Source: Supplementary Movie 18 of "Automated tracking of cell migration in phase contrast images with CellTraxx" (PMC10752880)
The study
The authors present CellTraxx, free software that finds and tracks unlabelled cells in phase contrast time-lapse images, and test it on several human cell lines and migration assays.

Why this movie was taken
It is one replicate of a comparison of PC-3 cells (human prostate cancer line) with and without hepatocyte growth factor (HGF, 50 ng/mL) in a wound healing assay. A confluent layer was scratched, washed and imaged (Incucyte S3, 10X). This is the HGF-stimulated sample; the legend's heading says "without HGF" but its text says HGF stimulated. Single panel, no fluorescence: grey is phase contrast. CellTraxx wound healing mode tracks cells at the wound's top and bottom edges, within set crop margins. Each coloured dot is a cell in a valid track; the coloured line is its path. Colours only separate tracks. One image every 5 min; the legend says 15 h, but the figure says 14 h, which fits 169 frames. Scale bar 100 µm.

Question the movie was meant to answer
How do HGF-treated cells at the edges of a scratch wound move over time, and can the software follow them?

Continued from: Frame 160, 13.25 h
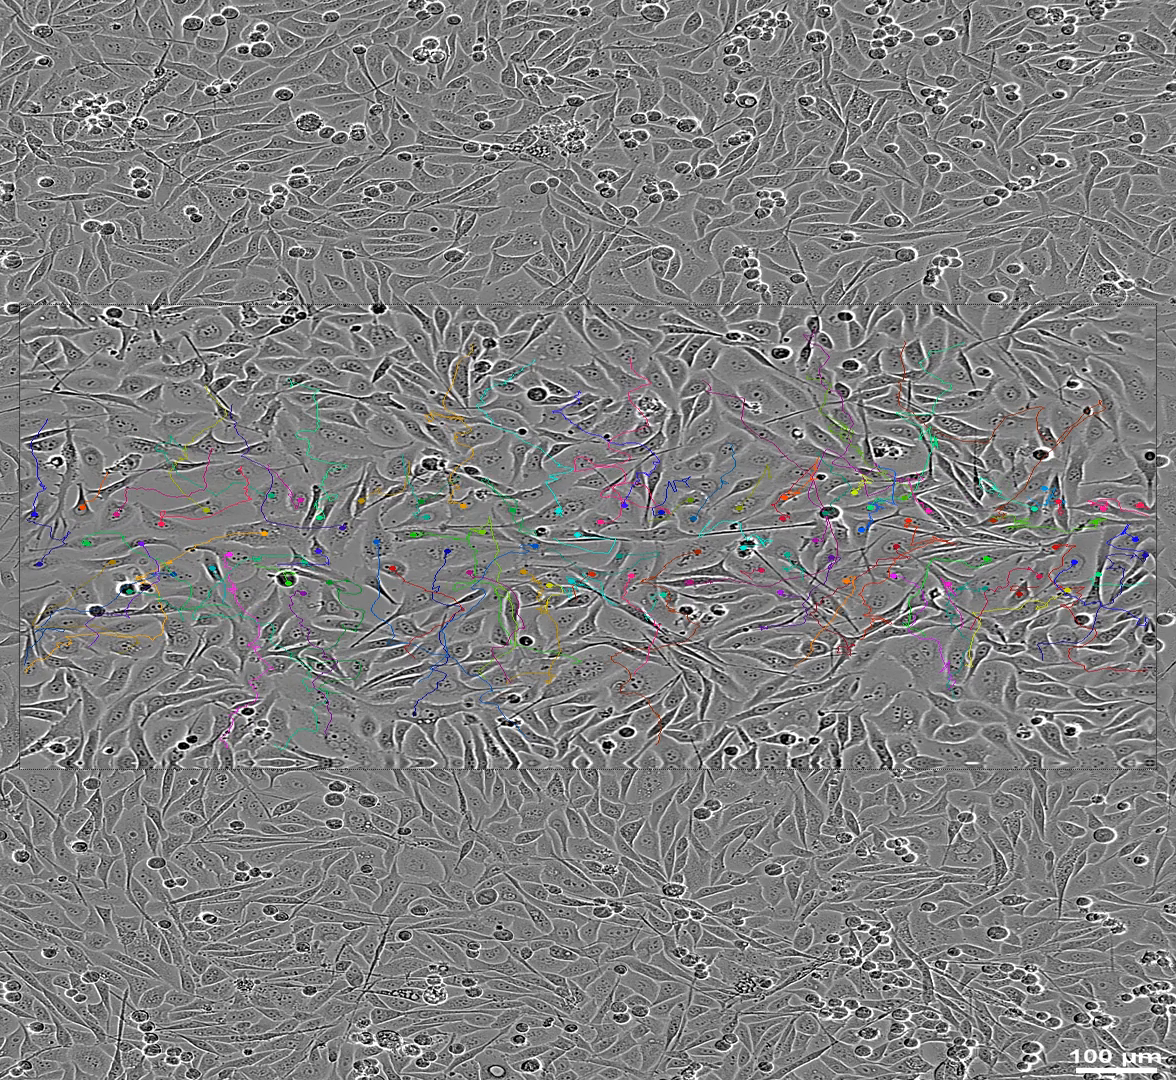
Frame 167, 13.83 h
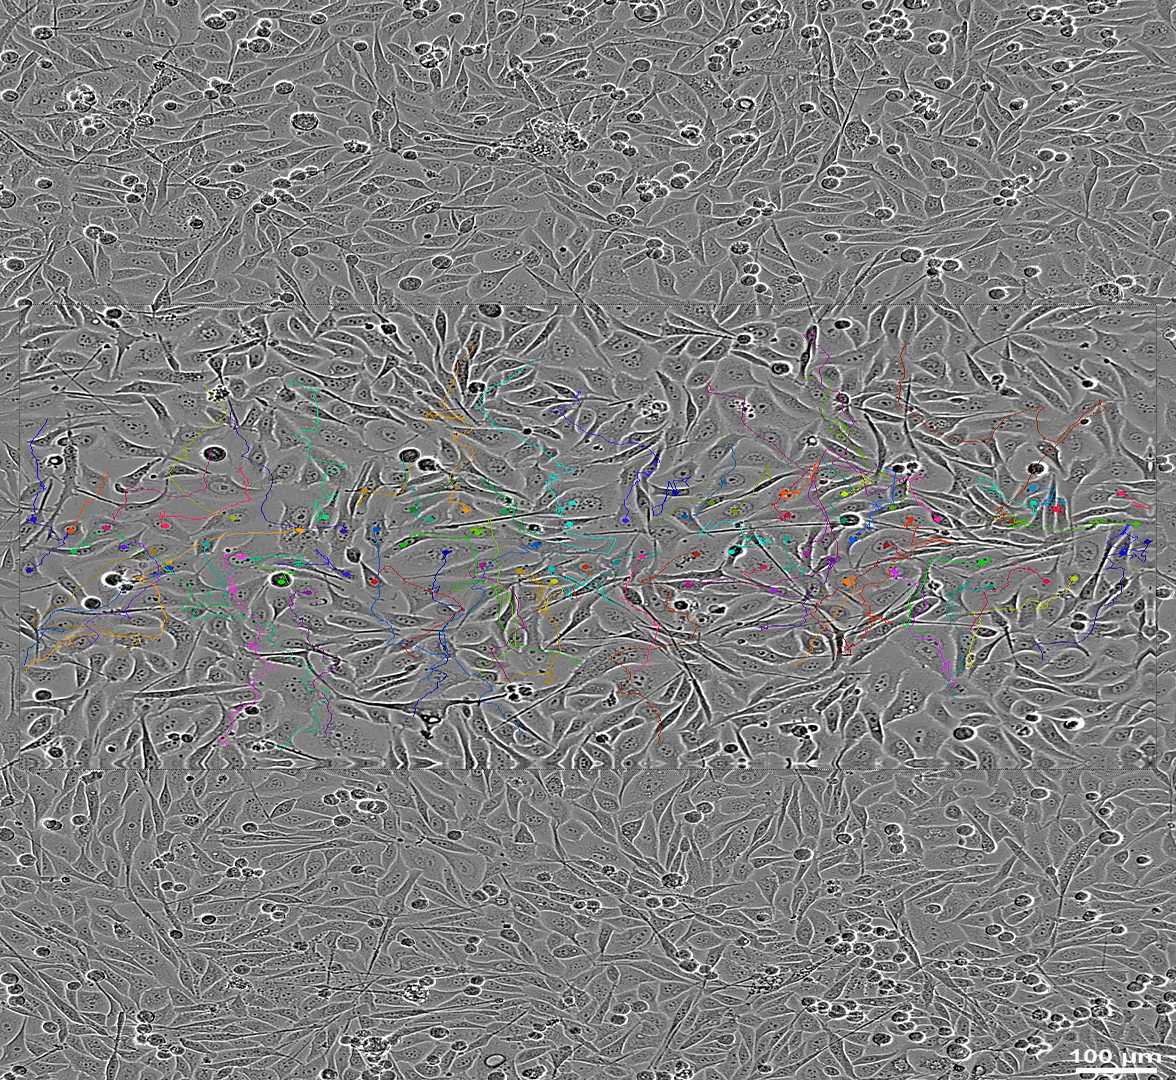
The wound zone is now mostly a place where cells round up, divide and respread in place, with few long crawls. A spindle-shaped cell in the sparse upper side rounds into a sphere between about 13.42 and 13.50 h, and another upper-side cell does so by 13.83 h. Both could be entering mitosis, but neither has divided. The lower-side migrant that had just rounded also stays single about 40 min later, still within the timing of earlier divisions. The mid-gap sphere is becoming oval, perhaps in anaphase, though no daughters are resolved.

Cells also return to the flat state: a bright upper-side pair flattens, and a phase-bright cell near the lower edge loses its halo after about 13.50 h, consistent with renewed adhesion. Most flat cells shift little, probably because neighbours restrict protrusion.

Upper- and lower-side cells intermingle across much of the former gap, yet bare substrate persists near one end. HGF-treated cells thus close it mainly by individual migration, with division adding cells, although HGF's share cannot be judged without the control.

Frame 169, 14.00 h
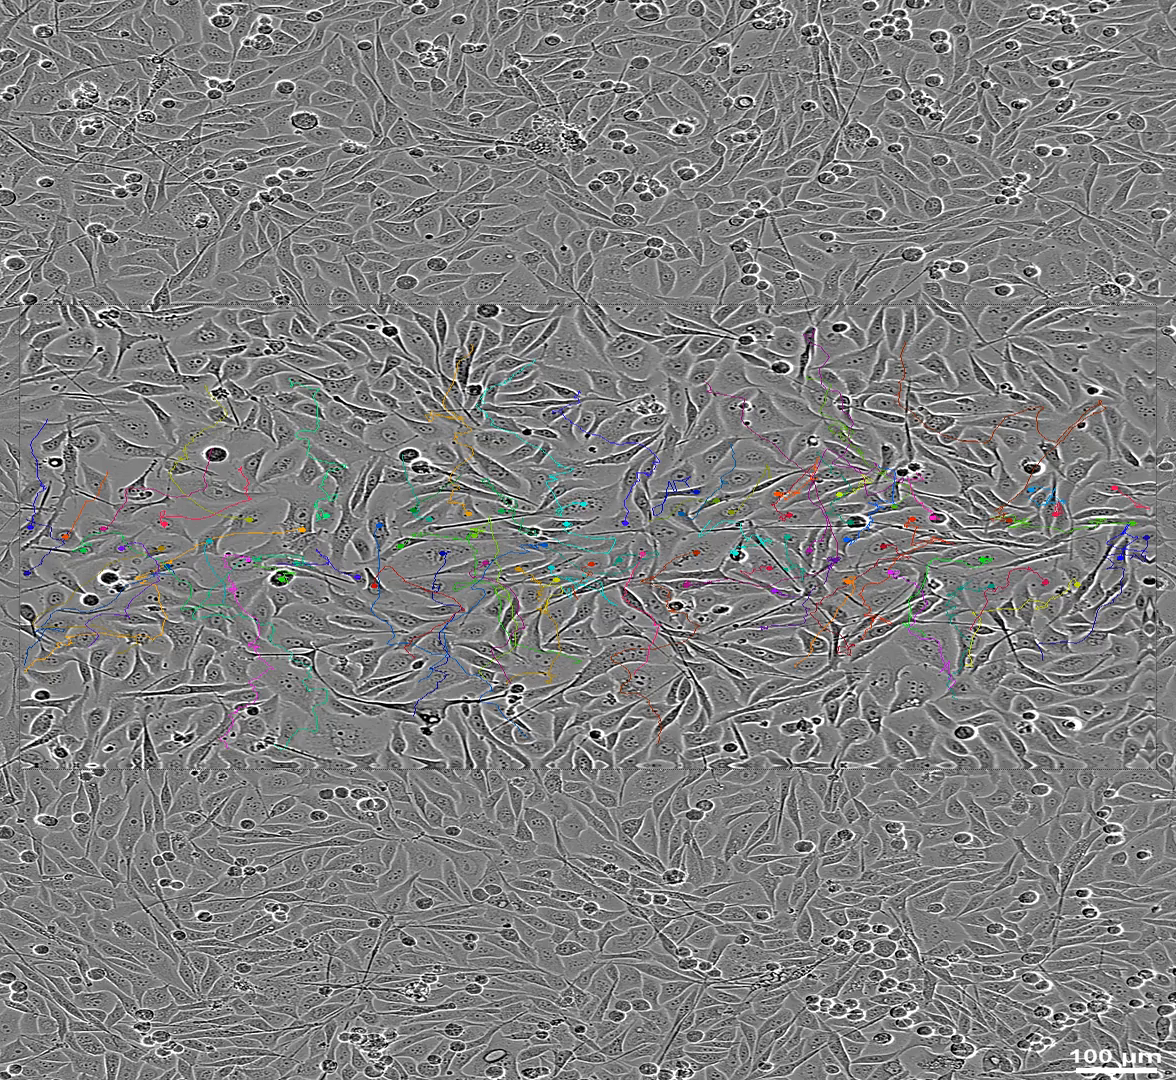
Rounding and respreading are the only clear activities in the last 10 minutes, because crowded flat cells barely shift and 10 minutes is short for crawling at the speeds seen here. On the more crowded side of the former gap, a tracked cell draws in from a flat shape at 13.83 h to a phase-bright sphere by 14.00 h. Such fast rounding fits mitotic entry, with adhesion disassembly and cortical stiffening, but its outcome lies beyond the movie.

A bright, lobed cluster in the upper front dims over the same interval, which suggests respreading cells rather than continued blebbing. The oval mid-gap cell still shows no separate daughters, so anaphase remains unproven. The lower-side sphere that rounded at about 13.17 h now looks less circular, possibly starting to divide near the usual 50 min.

The movie ends with upper- and lower-side cells intermingled but sparse patches still open, so the wound is populated by individuals rather than sealed by a sheet.

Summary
PC-3 cells fill the scratch mainly as loosely attached individuals. Crawling cells in general combine Rac-driven protrusion, integrin adhesion and myosin-powered rear retraction; the shape changes here fit that cycle, though no molecules were imaged. At 0 h many edge cells are rounded after scratching. By 1.5 h they have spread lamellipodia and both fronts advance. From about 2.1 h cells detach from the upper margin, and from about 5.6 h lower cells loosen too. Free cells stretch, retract, turn along the wound and sometimes go back, so fast crawling does not equal fast closure: the mean open width falls from about 390 to 210 µm by 5.5 h and 105 µm by 9 h. Divisions in or beside the gap (about 5.25, 7.08, 9.1-9.5, 11.0, 12.3 and 13.2 h) pause crawling and add cells. By 11.42 h the two populations meet in places, and after about 12.5 h crowded cells mostly divide or respread locally. At 14 h they intermingle widely, but sparse patches remain.

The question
The movie largely answers it. Edge cells spread and advance (0-1.5 h), then individuals leave and change direction (3.17-9.33 h), and the margins intermingle (11.42-14 h). The 5.58 and 8.83 h frames show detached cells and winding paths most clearly. CellTraxx follows many cells through turns and crowding, but one path restarts on the same cell (by 4.17 h), another jumps between adjacent stretched cells (about 9.3 h), and some visible cells carry no marker, so tracking accuracy needs manual comparison. This replicate does not show that HGF causes the scattering. In the unstimulated replicate (Supplementary Movie 17) single cells also leave the margins by 3.17 h, and the open width shrinks at nearly the same rate, about 30 against 31 µm/h over the first 9 h, although more open substrate remains there at the end. One field each cannot exclude a modest effect. High MET activity without added HGF has been reported in PC-3 cells (PMC3418572), which could narrow the difference.

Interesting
1. Migrants divide in open space, then their daughters crawl again. Most well-followed spheres changed shape or split 40-50 min after rounding, one took about 70 min, and a few cells that had only contracted respread undivided. One pair moved about 70 µm apart while still joined by a thin bridge (9.92 h), which was lost by about 10.5 h, so crawling may help pull daughters apart. I am confident that division occurs, but unsure how much it contributes to closure. Labelled histone H2B and a midbody marker, with and without a cell-cycle block, would measure this.

2. Opposed ends can stall a cell. The same free cell stretched twice (to about 240 µm at 5.58 h and again by 9.33 h), each time with its two ends moving apart, and each episode ended when one end let go. The second time a thin process stayed anchored from about 8.3 to 10.75 h before retracting. I am fairly sure of the movements, less of their cause. Fluorescent paxillin with focal adhesion kinase or myosin inhibition would test whether adhesion turnover or contraction sets the delay.

3. Detached cells often crawl along the wound or reverse (3.17-4.92 h), so polarity may arise internally once contact is lost. One turned by swinging a continuous lamellipodium, another reversed by blebbing. I am moderately sure of the pattern, less of its cause, since substrate left by scratching could guide them. A Rac biosensor on uniform and patterned substrates, with and without HGF, would separate these.

